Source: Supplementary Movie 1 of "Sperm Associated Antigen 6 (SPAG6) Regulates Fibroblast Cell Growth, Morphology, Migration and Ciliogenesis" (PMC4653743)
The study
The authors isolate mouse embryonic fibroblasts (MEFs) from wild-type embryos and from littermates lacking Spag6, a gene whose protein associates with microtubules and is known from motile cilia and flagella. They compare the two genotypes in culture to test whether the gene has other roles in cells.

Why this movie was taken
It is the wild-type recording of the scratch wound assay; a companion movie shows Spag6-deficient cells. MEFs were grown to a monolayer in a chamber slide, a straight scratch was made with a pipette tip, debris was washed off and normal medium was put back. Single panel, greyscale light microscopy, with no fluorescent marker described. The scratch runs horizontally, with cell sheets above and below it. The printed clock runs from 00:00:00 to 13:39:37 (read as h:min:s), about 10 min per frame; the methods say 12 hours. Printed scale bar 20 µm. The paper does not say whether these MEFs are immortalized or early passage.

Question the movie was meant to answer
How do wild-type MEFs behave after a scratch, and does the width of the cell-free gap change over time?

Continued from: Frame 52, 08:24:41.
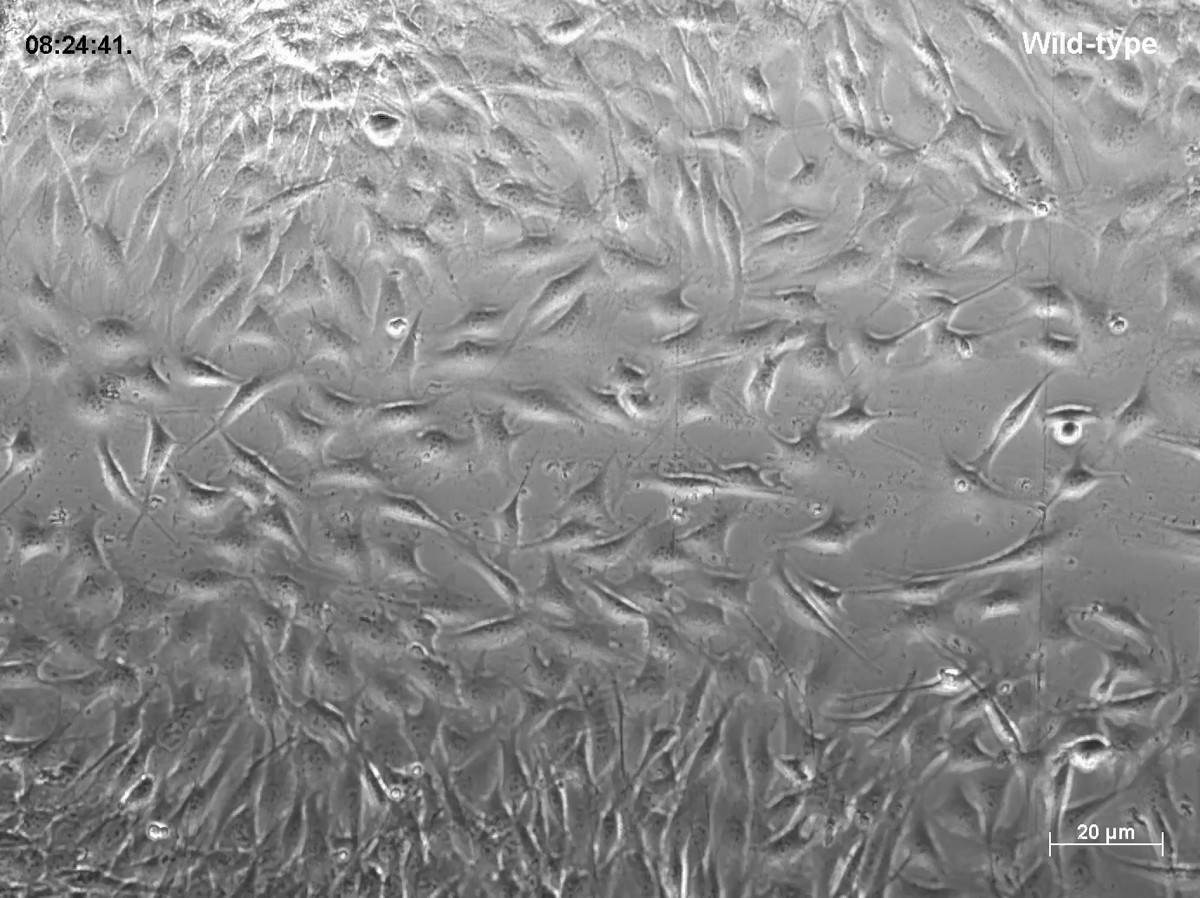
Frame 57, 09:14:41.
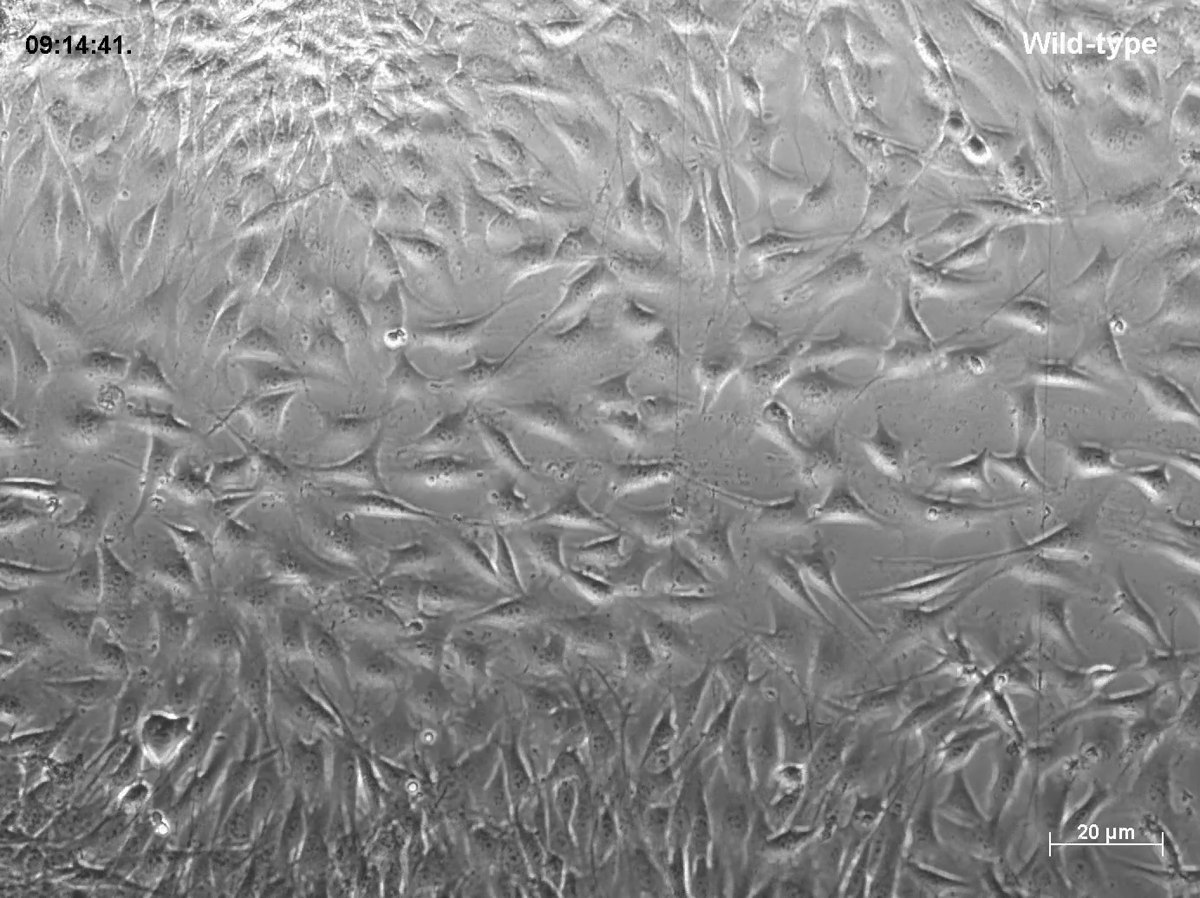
The widest opening is now being populated from within: fibroblasts already in it move farther in, and a new daughter joins them. The daughter that was still round at 08:24 is flattening by 08:34 to 08:44, then elongates and moves toward the lower sheet, trailing a long extension. It may still touch its sister. Alongside, the oblique spindle shortens after 08:54 into a triangular, then crescent-shaped body against the cell it had been touching, probably because myosin II drew in its rear. That contacted cell stretches along the wound instead of advancing. These cells now form a loose row with bare pockets on both sides, so the opening is being subdivided more than sealed. A star-shaped neighbour also becomes compact and moves inward.

The rounded cell far behind the upper margin did divide: two bodies appear at 08:44, then flatten. A bright paired body behind the upper front at 08:54, and rounded cells deep in the lower sheet, may also be mitotic, but remain unproven.

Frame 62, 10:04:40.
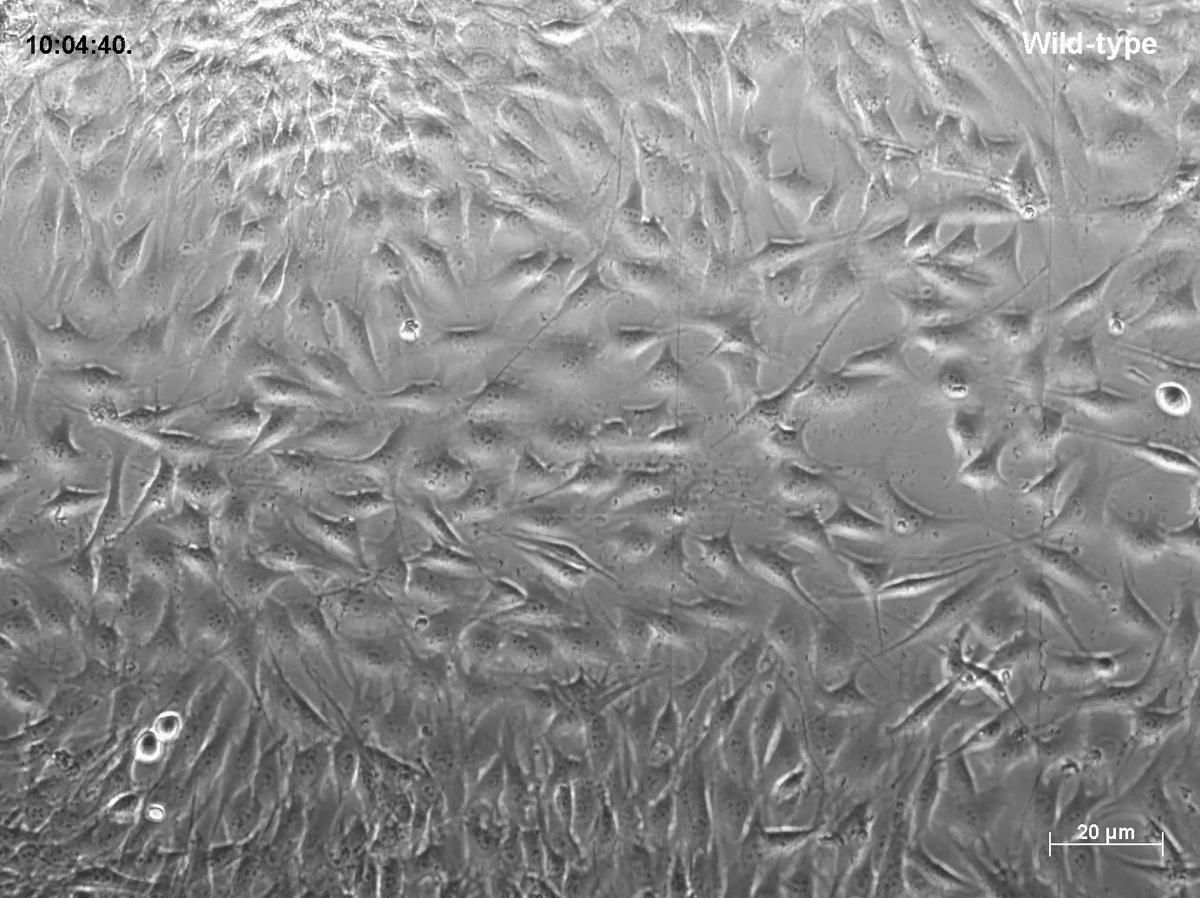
The fibroblasts in the widest opening are rearranging within it rather than sealing it. The star-shaped neighbour travels along the wound, not straight across, and reaches the loose row by 09:54 to 10:04, leaving a larger bare pocket behind. So the inward move I noted did not persist, and the pocket on that side has not been subdivided further. In the row, the two adjoining cells separate by 09:44. One draws out long arms, then becomes compact as the newcomer arrives, probably through myosin II contraction, with contact as a possible trigger. On the pocket's opposite side, a thinly spread cell begins to occupy free substrate. Elsewhere, intermingled cells leave little recognisable strip in the middle of the wound.

Division continues: the large bright cell deep in the lower sheet becomes two-lobed at 09:34 and two round bodies by 09:44, still unspread at 10:04. Beside the widest opening, a spindle retracts into a teardrop by 09:44 and then rounds, probably entering mitosis; daughters must confirm it.

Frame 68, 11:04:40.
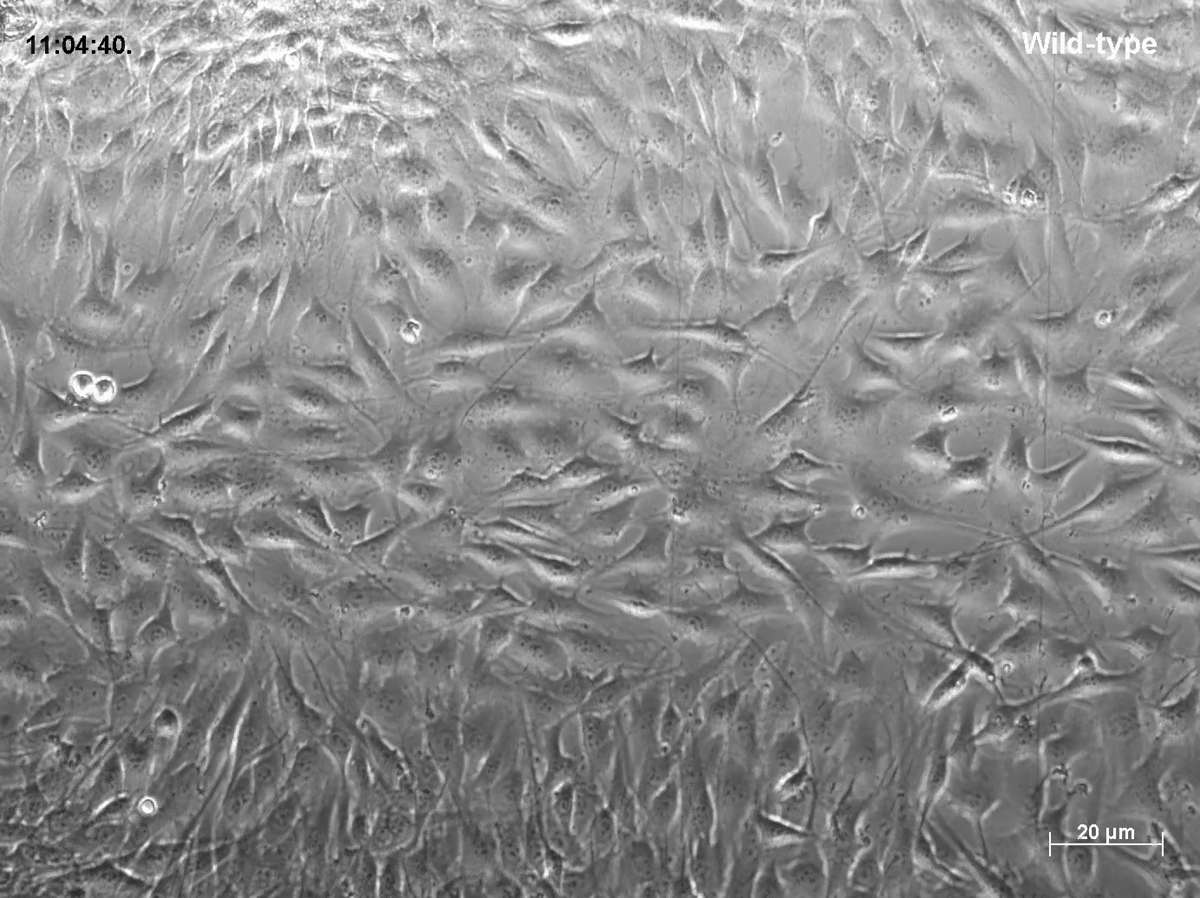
The fibroblasts are now colonising the last large bare pocket from several sides, while division keeps adding cells. On one side of the pocket, a cell of the loose row puts out a narrow process into it by 10:34, and its body follows, broadening by 10:54 with a neighbour close behind. On the other side, thinly spread cells cover more substrate. The pocket shrinks but persists; elsewhere no continuous gap remains recognisable. Several cells below it keep long processes converging on one spot, perhaps a sticky patch of matrix or shared contacts.

The rounded cell beside the opening was mitotic: its daughters appear by 10:14, already elongating, and are spread by 10:54. An upper-sheet cell rounds, splits by 10:44 and flattens within about 20 minutes, whereas the pair deep in the lower sheet begins flattening only around 10:44. Crowding may delay respreading there, though cell-to-cell variation could suffice. Within the former wound, another cell rounds from 10:44 and is two bodies at 11:04, so division continues in the repopulated area.

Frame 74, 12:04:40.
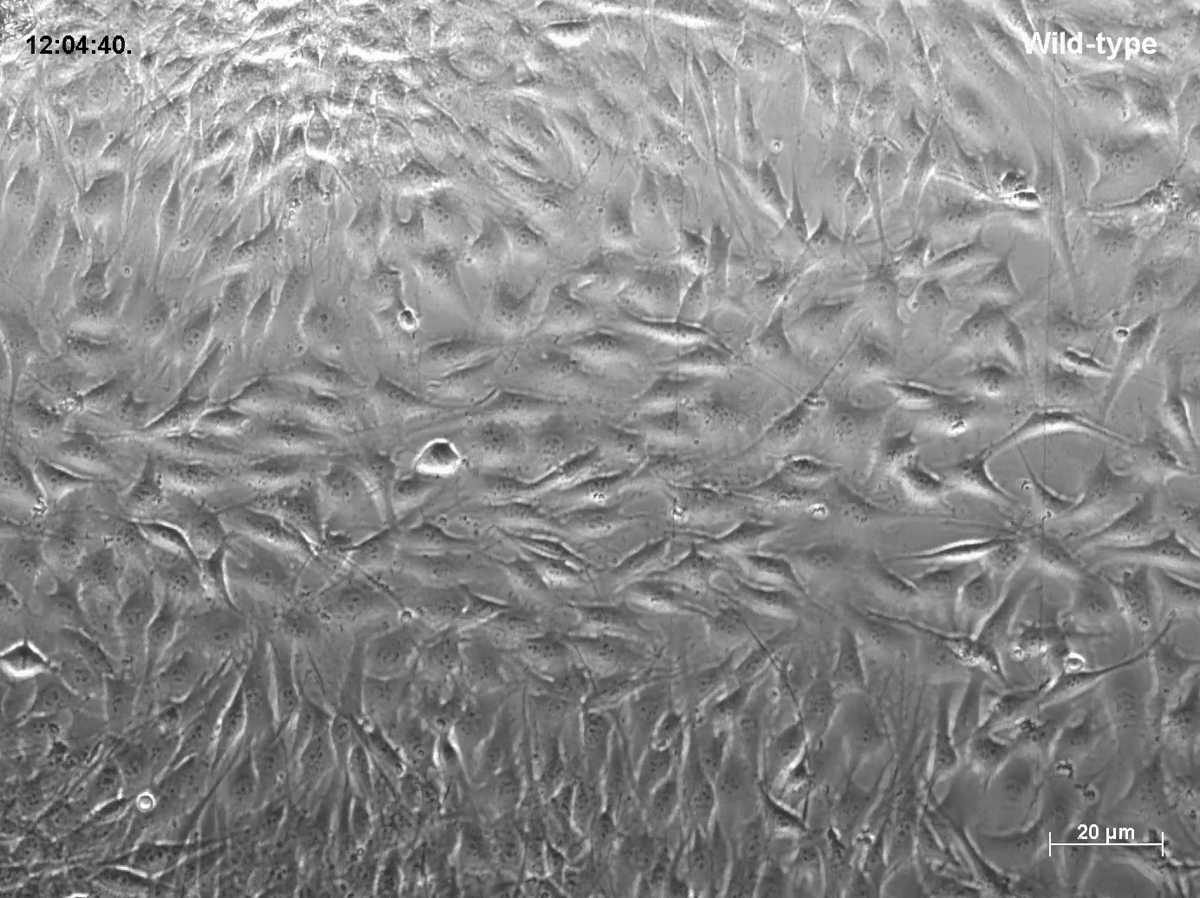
The fibroblasts have all but erased the wound as a continuous strip, but they go on moving, so bare patches still open and shift. Beside the old pocket, the adjoining cells slide along the wound while a spindle from the opposite side arches over a space that widens from about 11:34 into a smooth-edged hole. Its concave rim is probably contractile actin in stretched cells pulling between end adhesions. Coverage is therefore not strictly one-way. Below it, a bright spindle creeps toward the spot where processes converge, keeping that spot a candidate for guidance by matrix or contact.

The pair inside the former wound did divide and is spread by 11:34. An upper-sheet cell rounds at 11:34, is two bodies by 11:44 and begins flattening by 12:04; a bare oval opens beside it, perhaps where its lamella had been. A lower-sheet cell goes from rounding to two bodies to respreading within about 30 minutes. Two more cells, one in the former wound, are rounding by 12:04, probably entering mitosis.

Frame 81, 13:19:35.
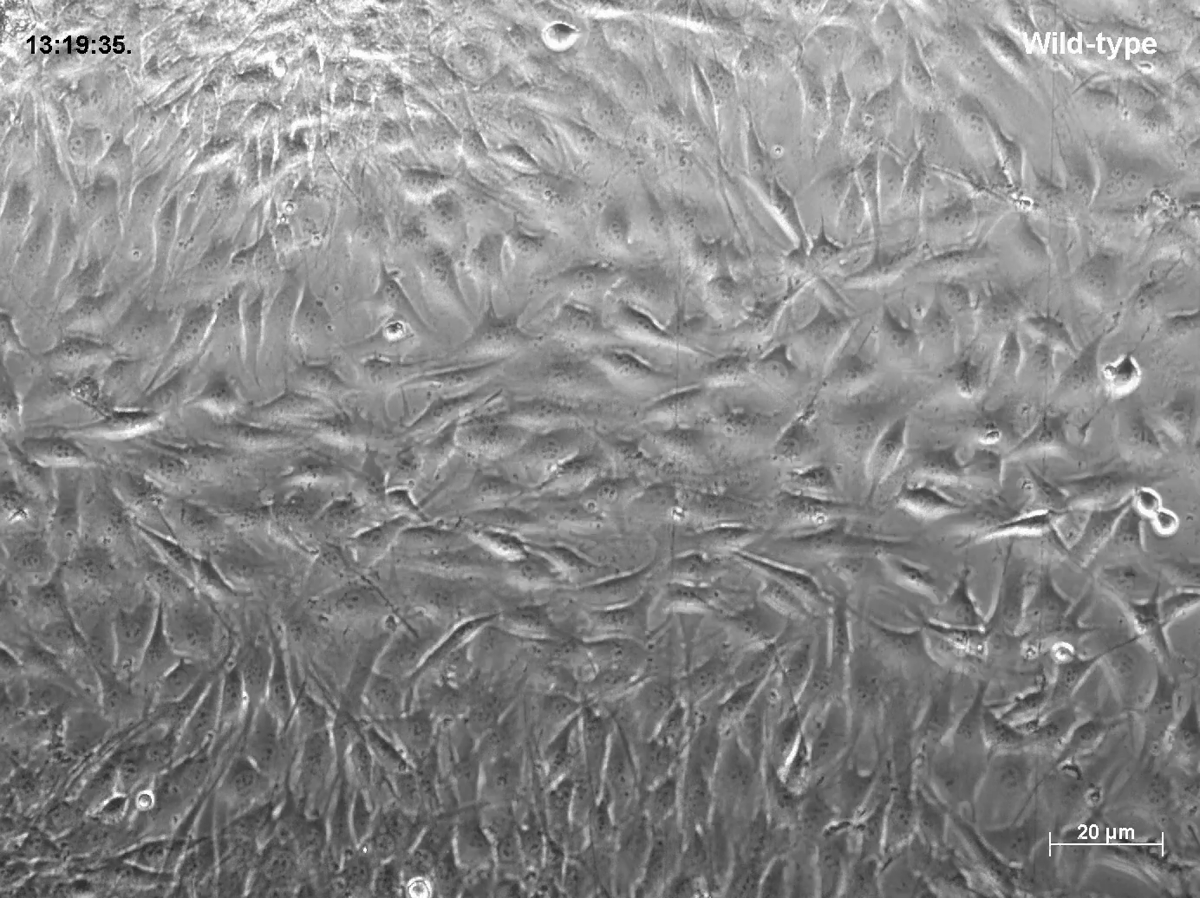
The fibroblasts close the hole beside the old pocket, and the former wound is now a loose, moving cell layer with only small bare patches. The arching spindle draws in one long arm between 12:14 and 12:24 and is compact by 12:34. Its end adhesion probably gave way under myosin II tension. Neighbours then spread into the space, which is no longer distinct by 12:54, so the hole was a temporary gap between stretched cells. The bright spindle below reaches the spot where processes converged, but that convergence loosens, weakening the case for a lasting guidance cue.

Many cells in the former strip lie along it, while much of the lower sheet points toward it, perhaps because opposing fronts crowd the newcomers sideways.

Both rounding cells were mitotic: they are two-bodied by 12:14 and 12:24, and have respread by 12:54. Another beside the closed hole is round by 12:54 and two bodies by 13:19. Two more, nearby and in the upper sheet, have newly rounded; mitosis there is unproven.

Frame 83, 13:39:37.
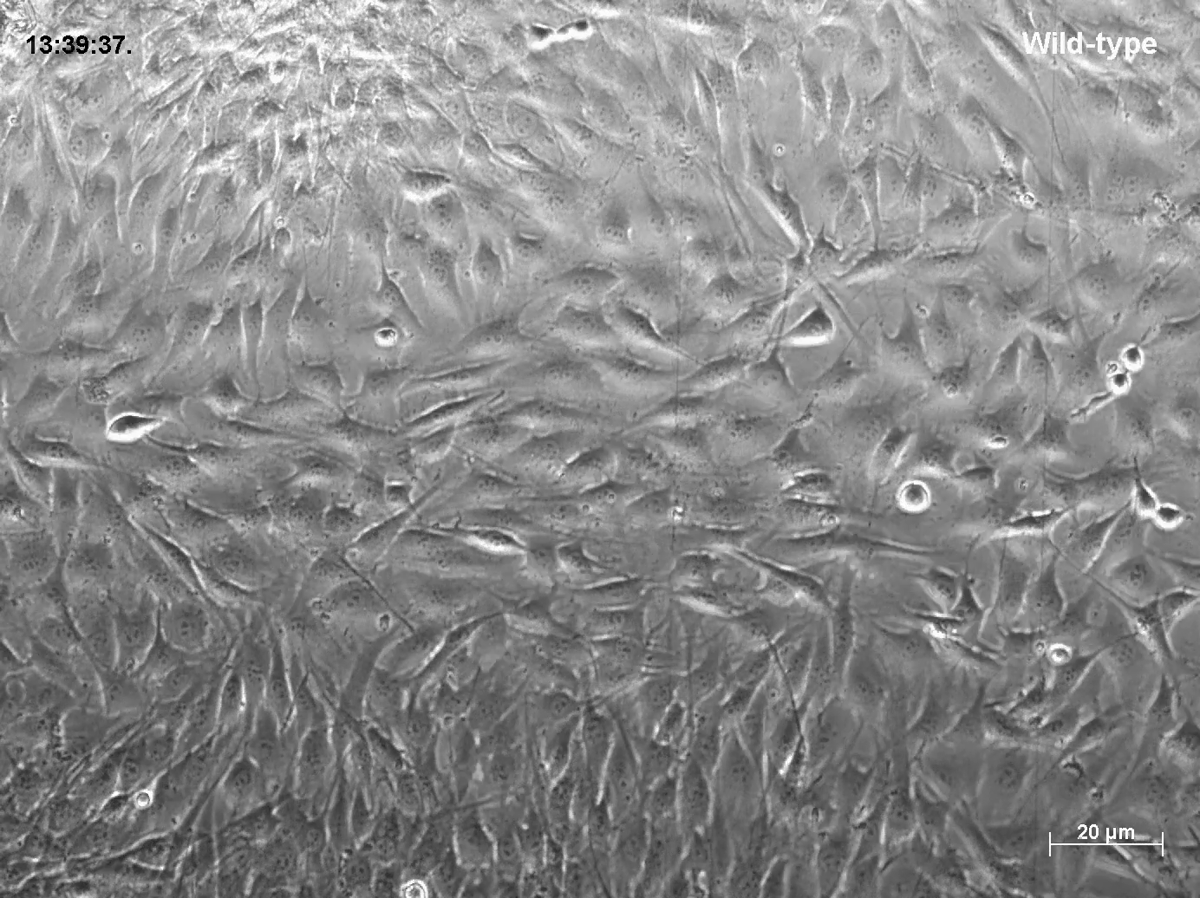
The fibroblasts end the recording as a joined, loosely packed layer that is still dividing and reshaping, with only small bare patches left. Both cells that had newly rounded were mitotic. The upper-sheet cell is two bodies by 13:29 and its daughters are already elongating at 13:39; the one near the closed hole splits only by 13:39. In the pair beside it, one daughter draws out into a pointed shape while its sister stays round, again showing unequal respreading. A spindle in the former strip shortens by 13:29 and is a sphere by 13:39, probably entering mitosis. Two other cells contract into a teardrop and a triangle, which could be rounding for division or just rear retraction.

Overall, wild-type MEFs crept inward slowly for the first 100 minutes or so, narrowing the gap by about 15%, then somewhat faster, closing it through scattered individual migration with division adding cells. This movie cannot apportion those contributions, and Spag6's role depends on the mutant comparison.

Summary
Wild-type MEFs closed the scratch mainly as loosely connected individuals, with division adding cells. Until about 01:45, border cells polarised, protruded and retracted while the margins crept in slowly, narrowing the gap by about 15%; probably few adhesions lasted long enough to carry traction. The advance then quickened modestly, and by 03:34 both sheets were plainly invading and spaces had opened between cells behind the margins. Cells advanced by extending a front, moving the body and releasing the tail, as the isolated cell did between 05:24 and 05:34. Rac-driven protrusion, integrin adhesion and myosin II contraction probably drive this cycle, but no molecule was imaged here. Cells repeatedly rounded, divided and respread, often within 30–60 minutes, both at the fronts and deeper in the sheets. Opposing leaders nearly met by 06:54, and interleaved cells bridged the middle by 07:44, although some cells that met drew back. The last large pocket shrank unevenly, and a temporary hole opened from 11:34 and was gone by 12:54. By 13:39 a loose, still-dividing layer covered the wound.

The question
Wild-type MEFs invade the scratch from both sides, and the gap clearly narrows until no continuous strip remains. Its cell-free area falls to about 85% of the starting value by 01:44, 60% by 03:34, 35–40% by 05:34 and 15–30% by 06:54, depending on how thin lamellae are counted, with large local variation. At 09:14 only separate bare pockets persist, and at 13:39 only small patches. Frames 00:00, 01:44, 03:34, 05:34, 06:54, 09:14 and 13:39 show this.

The movie answers the descriptive question clearly. It only partly explains closure, because migration and proliferation act together. It is one field and its absolute scale is doubtful. In the companion Spag6-deficient movie, outlined the same way, about 60% of the cell-free area remains at 06:54 and over a third at 13:04. That difference fits slower closure without Spag6, but one field each cannot establish it.

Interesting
Sister cells often respread unequally: one flattens or elongates while the other stays round, as at 08:24 and 13:39. Unequal adhesion inheritance or local crowding could explain this. The observation is fairly secure, the cause unknown. Tracking sisters with labelled paxillin and actin, at sparse and dense plating, would test it.

Divisions are frequent at the fronts, and rounding halts leaders, as at 05:04. Division could therefore both supply cells and interrupt advance. I am confident of the divisions, but not of their net effect or of any wound-induced increase. Tracking all cells, with and without a mitotic block, and comparing division rates with unwounded areas would separate these.

Many cells in the former strip lie along it, while much of the lower sheet points toward it. This pattern is already clear by 09:14 and persists to 13:39. Crowding by opposing fronts or scratch-made grooves or matrix tracks could guide them. The pattern is fairly secure, its cause speculative. Orientation measurements in scratches versus removable-barrier gaps, with fibronectin staining, would discriminate.

